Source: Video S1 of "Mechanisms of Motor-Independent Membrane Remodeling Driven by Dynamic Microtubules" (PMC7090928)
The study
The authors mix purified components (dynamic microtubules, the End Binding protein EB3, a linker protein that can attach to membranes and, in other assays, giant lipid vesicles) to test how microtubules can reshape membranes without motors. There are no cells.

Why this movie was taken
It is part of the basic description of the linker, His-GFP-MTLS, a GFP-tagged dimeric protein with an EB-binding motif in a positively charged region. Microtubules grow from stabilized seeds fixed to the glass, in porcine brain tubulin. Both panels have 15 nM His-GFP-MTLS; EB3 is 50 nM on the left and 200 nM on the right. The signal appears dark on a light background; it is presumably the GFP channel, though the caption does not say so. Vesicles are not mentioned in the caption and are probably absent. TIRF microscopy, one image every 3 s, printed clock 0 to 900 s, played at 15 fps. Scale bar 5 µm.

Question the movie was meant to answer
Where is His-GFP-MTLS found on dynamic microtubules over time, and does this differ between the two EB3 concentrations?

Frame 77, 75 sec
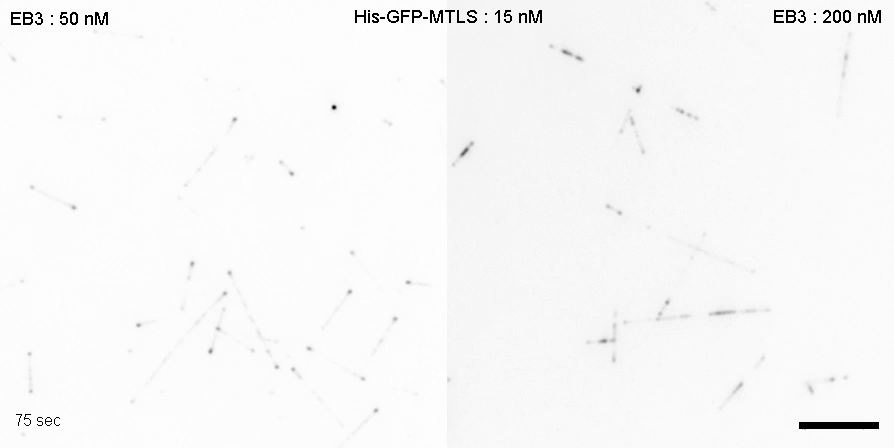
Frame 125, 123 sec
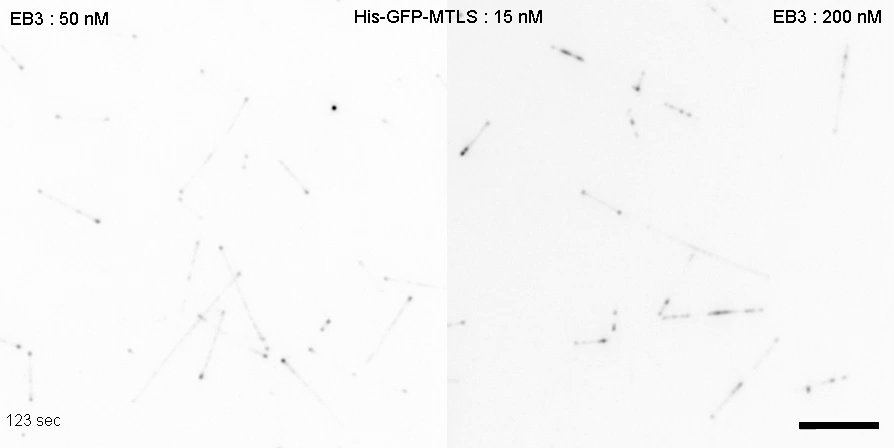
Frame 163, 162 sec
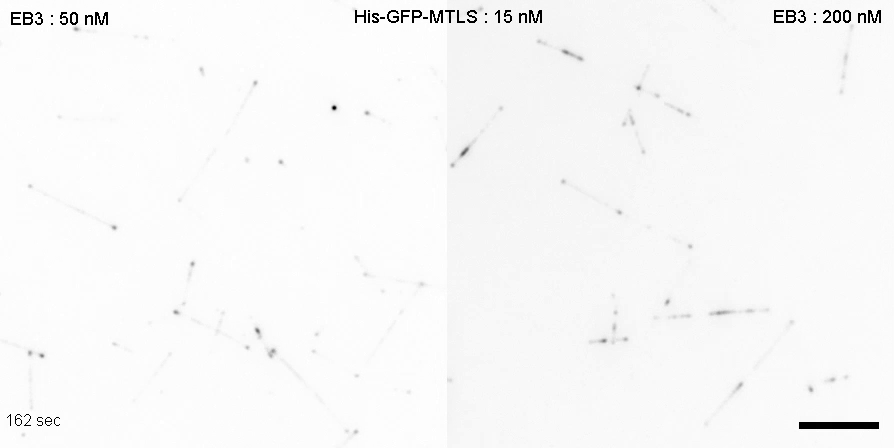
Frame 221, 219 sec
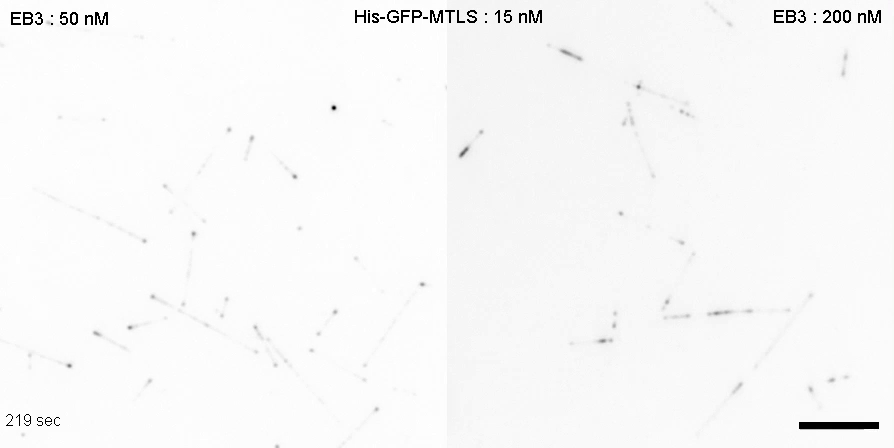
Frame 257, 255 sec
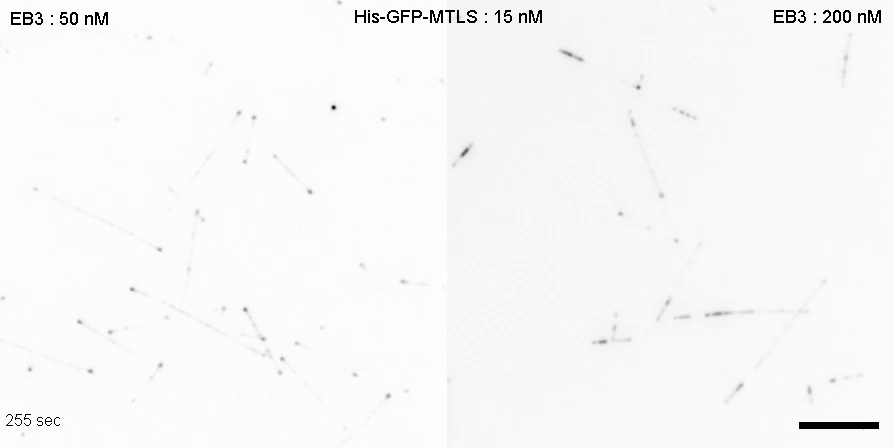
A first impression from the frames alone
Linker spots stay on some shrinking microtubule ends, where the EB3-binding cap should be gone. Seen: several ends retreat many micrometres at about 14-24 µm/min while still carrying a weak to clear His-GFP-MTLS spot; others lose the spot as shrinkage starts. Known: EB proteins favour the GTP-like cap, so a purely EB3-dependent passenger should leave. Inference: the positively charged region may hold the linker on old lattice, so that the receding end sweeps it up, or linker-EB3 clusters may track depolymerising ends. This matters because such a link could let a shrinking end pull on a membrane as well as a growing one. Why only some ends keep the spot is unexplained.

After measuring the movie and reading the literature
A membrane-linker protein gathers on shrinking microtubule ends
With no membrane present, a linker protein known for marking growing microtubule ends was also brighter on rapidly shrinking ends than on the same stretch of filament seconds earlier in 10 of 12 hand-picked retreats at the higher EB3 dose; why it gathers there was not tested.

Growing microtubule ends carry an EB-rich cap, and this linker is known for riding on it. Does it also sit on ends that are falling apart? At 200 nM EB3 it does, in 10 of 12 clean retreats; at 50 nM it probably does, but four usable events are too few.

Kymographs show, below many growth triangles, a dotted line running back along the receding edge. The lattice is beaded, so an edge can look bright by chance, and my first, unselected pass found no excess over a cut-lattice null. Its edge finder preferred bright beads, and seeds and crossings contaminated it. With stretches chosen by eye and a threshold edge, the 200 nM end is 2.15 times the lattice; the same place was 1.20 times 6 s earlier and near background 3 s later (p=0.0017). The aligned profile peaks at 2.02, against 1.09 in the null. The 50 nM brightness test failed (p=0.41), although the fitted excess was positive in 4 of 4 after one bad event was dropped. Selection may inflate these sizes. The spot is far weaker than the growing comet, and 'only some ends' may partly reflect a dim signal near lattice noise.

The mechanism is untested. The paper measured linker diffusion and an off-rate of 1.7/s on the lattice. An end retreating at 0.32 um/s and sweeping molecules along should hold about 0.19 um worth of extra lattice signal within a second. I find 0.31 +/- 0.10 um at 200 nM, the right order, but 0.60 at 50 nM, and the excess does not rise with speed as sweeping predicts. Build-up with distance is mixed at 200 nM (6 events up, 4 down) and upward in 4 of 4 at 50 nM. Sweeping is my best guess, only slightly ahead of a preference for the open, curling end. A carried-over cap is unlikely. EB3-free free microtubules at faster sampling, with a tubulin channel, would decide. No other movie opened could test free ends (0 of 4).

The biological consequence is not new. The source paper shows the linker, without EB3, gathering where shrinking ends pull membrane, and shrinking ends pulling linker-coated beads with several piconewtons. What the passages I read do not state is that the free linker already collects there; the Fig S1A kymographs include shrinkage without comment. Shrinking-end tracking by diffusing binders is established for kinetochore proteins, though single NDC80 complexes do not do it. This is a new case of a known kind, and suggests that membrane is not required for the accumulation.

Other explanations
1. Preference for the open or curled end, or EB3-linker clusters binding it (about 35%). For: excess tends to exceed v/koff, no rise with speed. Against: the paper sees linker but not EB3 at shrinking tips, though only with membrane. Not excluded.
2. Fixed lattice beads, edge-detection bias or selection of clear events (about 10% as the whole explanation). For: the unselected first pass found no excess. Against: same-place comparison and cut-lattice null in the clean 200 nM set.
3. Remnant GTP/EB3 cap carried back (about 5%). For: EB3 is present. Against: the spot persists over micrometres of lost old lattice and is much dimmer than the comet.
4. Optical effect, e.g. end nearer the glass (about 5%). Against: brightening is confined to about 0.25 um and moves with the edge. No tubulin channel to exclude it.

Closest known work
PMC7090928 (source, opened) is nearest: the same linker follows shrinking ends when on membrane or bead. Left as new: the free linker, with neither, is brighter on shrinking ends (10 of 12 selected events at 200 nM EB3).
PMC5940359 (opened): monomeric NDC80 at 200 pM does not follow shortening ends, assemblies of two or more do; discusses biased diffusion. Same kind of behaviour, different long-residence protein.
PMC5079405 (review, opened): NDC80 diffuses on the lattice and tracks shrinking ends weakly; Ska, which binds straight and curved protofilaments, tracks them, the analogue of rival 1.
PMC3923297, PMC6742484, PMC6459870: abstract openings only, not opened.
Eight searches of open abstracts found no paper on an SxIP/EB linker without cargo on shrinking ends; this does not prove absence.

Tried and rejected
First pass, 30 events, contrast-maximising edge detector: no excess over null. Set aside because that detector seeks bright beads, and seeds, crossings and growing tips contaminated events and null frames. The second pass chose 22 stretches by eye after the kymographs had been seen, so selection may inflate size; 5 were dropped for too few edges, and L4 387 from the excess fit for a near-zero normaliser. Retained-cap and optical rivals cannot be tested without EB3 or tubulin channels. Distance and speed tests do not settle the mechanism.

